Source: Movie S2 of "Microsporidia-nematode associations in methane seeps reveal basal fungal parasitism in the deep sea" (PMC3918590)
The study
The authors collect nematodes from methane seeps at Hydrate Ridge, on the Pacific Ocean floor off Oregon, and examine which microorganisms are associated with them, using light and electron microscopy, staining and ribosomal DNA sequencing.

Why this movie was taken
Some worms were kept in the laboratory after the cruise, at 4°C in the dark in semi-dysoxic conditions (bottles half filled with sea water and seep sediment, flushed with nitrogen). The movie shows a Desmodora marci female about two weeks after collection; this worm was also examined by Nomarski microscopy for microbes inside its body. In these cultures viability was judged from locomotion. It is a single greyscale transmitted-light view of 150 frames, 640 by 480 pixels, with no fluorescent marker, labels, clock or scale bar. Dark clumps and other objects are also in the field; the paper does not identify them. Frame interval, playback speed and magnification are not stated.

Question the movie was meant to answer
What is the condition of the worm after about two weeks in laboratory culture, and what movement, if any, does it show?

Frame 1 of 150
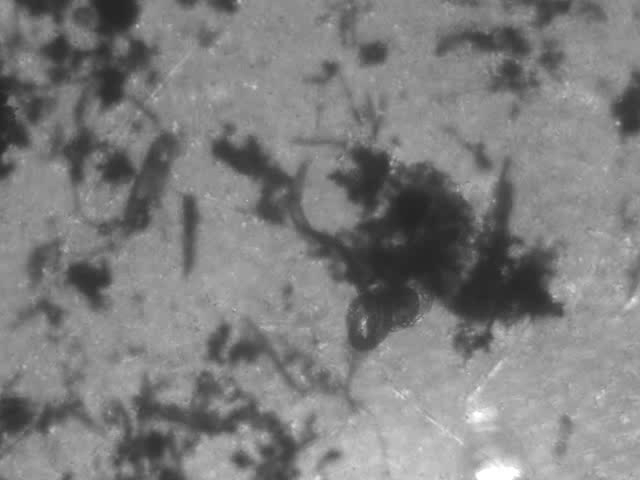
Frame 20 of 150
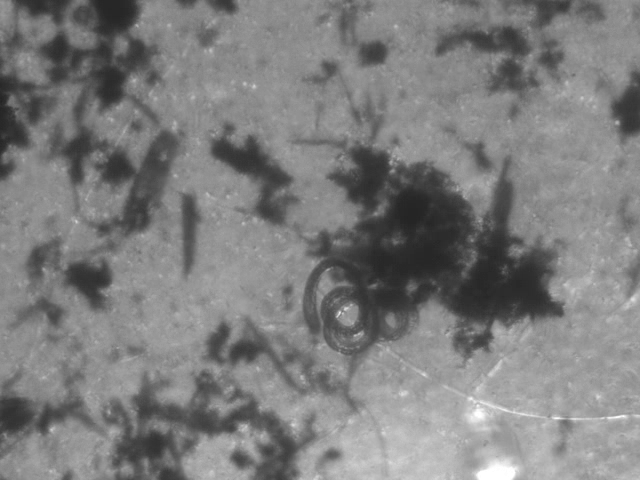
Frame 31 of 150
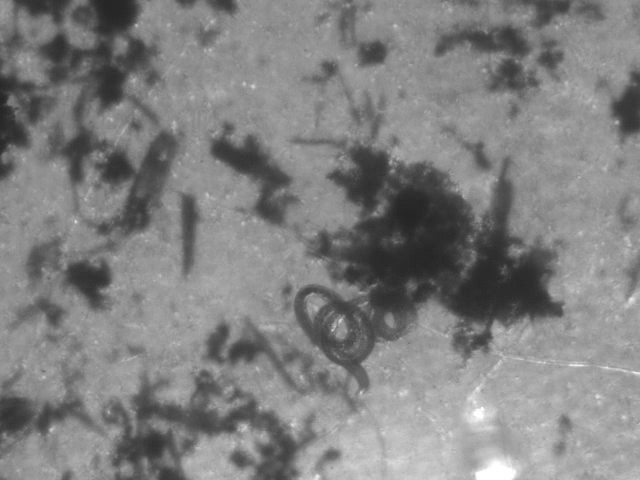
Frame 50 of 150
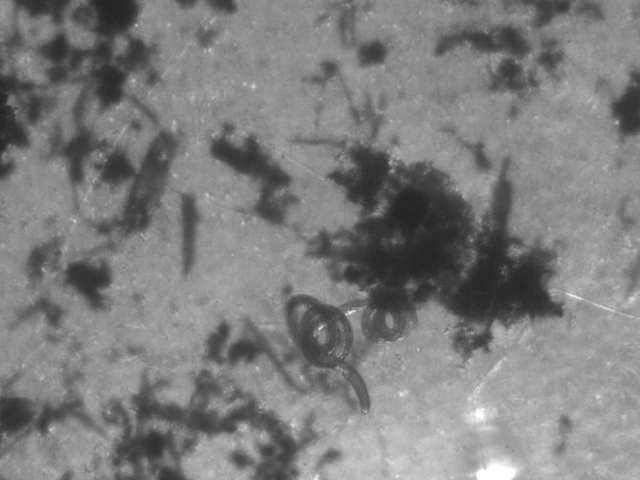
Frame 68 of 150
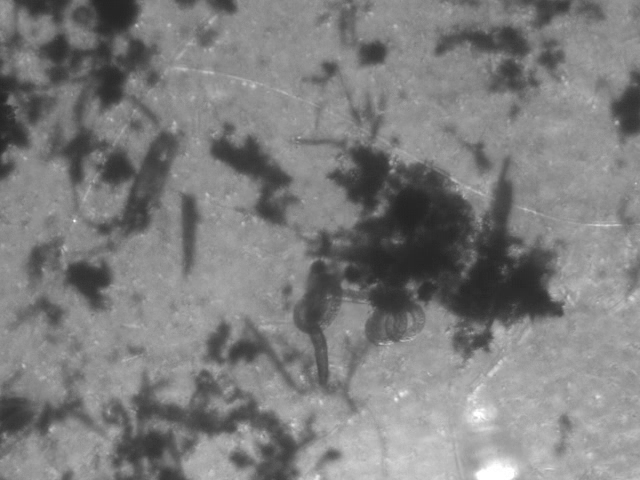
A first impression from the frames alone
A reportedly microsporidia-infected female still bends, reverses and pushes debris, yet stays coiled and never travels. Seen: the free end reverses its bend (frames 1-20), extends (31-56), unfolds a hairpin (96-103) and sweeps to the aggregate (103-109). Some segments stay tightly curled for long periods and no sustained travelling wave carries the animal away. Established knowledge: the summary reports microsporidia in this female from the authors' legend, and my recollection of the published work, to be verified, is that this parasite can target body-wall muscle. Inference: if so, the movie shows useful muscle function despite infection. The persistent coils could be normal behaviour, a response to stress, or an effect of uneven muscle damage along the body. The movie alone cannot choose.

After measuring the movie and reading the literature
Infected deep-sea worm moves and partly uncoils
One filmed seep nematode, reported by its authors as parasite-infected, bends both ways, hauls debris, loosens one of its two coils and shifts onto the debris, and the paper's own shipboard photograph shows another worm of the species in a similar two-coil posture, so coiling alone is not evidence of muscle damage.

First, what could not be tested: no uninfected worm is filmed, the other movie is a z-stack, and the image of spores in this worm, Fig S5, could not be opened. Infection rests on the legend, and the cause of coiling is untested. Everything below concerns one worm in one movie.

The worm is active. Its free end reverses its bend within about 20 frames (turning +91° at frame 1, -91° at frame 19), winds an extra loop over the left coil and extends beyond it. From about frame 88 it hauls on the dark aggregate: one lobe shifts about 50 pixels and springs back by frame 120, while a static patch moves at most one pixel. At frame 96 the hairpin opens suddenly, tip motion rising from 0.5 to 31 and later 67 pixels per frame, as if stored bend or a stuck tip were released (inference). These parts of the first reader's account stand.

'Stays coiled and never travels' is too strong. The right coil is still for at least 49 frames (correlation at least 0.95, frames 13-61), then spreads into a loose helix and has left its place by frame 86. That is one coil of two. The left coil changes shape but remains a coil as it moves about 42 pixels onto the aggregate in frames 105-112. After about frame 119 it cannot be made out; open arcs on both sides at the end suggest unwinding, but a tight bend is seen over the aggregate at frames 126-132 and complete unwinding is not shown. The worm shifts position without leaving the field.

The paper's Figure 1D, a D. marci aboard ship beside bacterial mat, shows two adjacent coils and a free end, much like frame 20. That worm's infection status is not given, so it shows the posture is not peculiar to this animal or to two weeks of culture, but not that infection is irrelevant. A related desmodorid, Laxus oneistus, curls around itself out of sediment, attributed to thigmotaxis. An ordinary holding or handling posture is the best reading, perhaps aided by sticky debris.

The muscle idea has a real basis: the parasite targets body-wall muscle, with filament loss in severe cases. But no measurement links it to these coils. The authors already report that infected hosts live at least six weeks and that no locomotory differences were detected, with limited analysis. Useful movement despite infection is therefore essentially the movie's own message. What remains is a description of one worm's movements, without clock or scale.

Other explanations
(a) Uneven infection damage keeps some segments curled (about 0.07). For: TEM shows muscle-cell decomposition, reaching filaments in severe cases (3 infected females, 1 uninfected); spores cluster at mid-body near the uterus; long-lived coils here. Against: 1 of 2 coils loosens, bending works in both directions at the free end, similar coils appear in Fig 1D; lost filaments would be expected to weaken, not hold, a bend (inference). Untested in this worm. (b) Handling, light, warming or oxygen stress (about 0.25 as the trigger; overlaps the preferred reading). For: a cold dysoxic-culture animal under a microscope. The movie cannot test it. (c) Entanglement in debris or sticky strands (about 0.3 as a contributor). For: aggregate dragged and recoiling, strands between coil and clump at f99-101, abrupt release at f96-97. Against: free winding in f15-31 needs no obstacle. (d) Two worms, one per coil (about 0.1). For: the aggregate hides much of the body. Against: a body-like strand joins the coils at f50-76, and Fig 1D shows a double coil labelled as one worm. If true, the coil-loosening argument would concern a different animal. Probabilities overlap and do not sum to one.

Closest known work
PMC3918590 (opened): nearest. Same worm; live infected hosts, muscle targeting and no detected locomotory difference are reported, and Fig 1D pictures coils. Left as new: only the description of this one worm's bends, debris pull and coil changes. PMC3294214 (opened): Laxus oneistus, a desmodorid, curls with only the anterior-most part protruding, attributed to thigmotaxis; same kind of posture, different genus, infection not discussed in the passages read. PMC4928854 (opened): Nematocida displodere proliferates in C. elegans muscle and epidermis; no locomotion result for infected worms in passages read. PMC5179134 (opened): Pancytospora epiphaga in epidermis and muscle; none in passages read. PMC5951539 (opened): nematodes under low oxygen; passages returned gave no coiling result.

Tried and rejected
My first draft said both coils unwind; a contrast-stretched look inside the aggregate could not show this for the left coil, so the claim was narrowed to 1 of 2. The chained coil track stalls at (353,268) by f115-116, probably locking onto static debris, so only f105-112 is used. Drift or duplicate frames as the cause of fast motion: rejected (static control). The first aggregate track hit its 40 px limit and was repeated with 70 px; a second template (f98) jumped to false matches and was dropped. Right-coil correlation falls to 0.68 (f77) but returns to about 0.8 after f105 with no coil visible, because the patch contains aggregate, so correlation proves neither persistence nor loss on its own and the images carry the point. Left-coil correlation similarly returns to about 0.6. No automatic midline: the aggregate hides much of the body; hand readings carry perhaps 5-10 px error. Searches found no locomotion study of muscle-infected marine nematodes; these limited searches prove little.

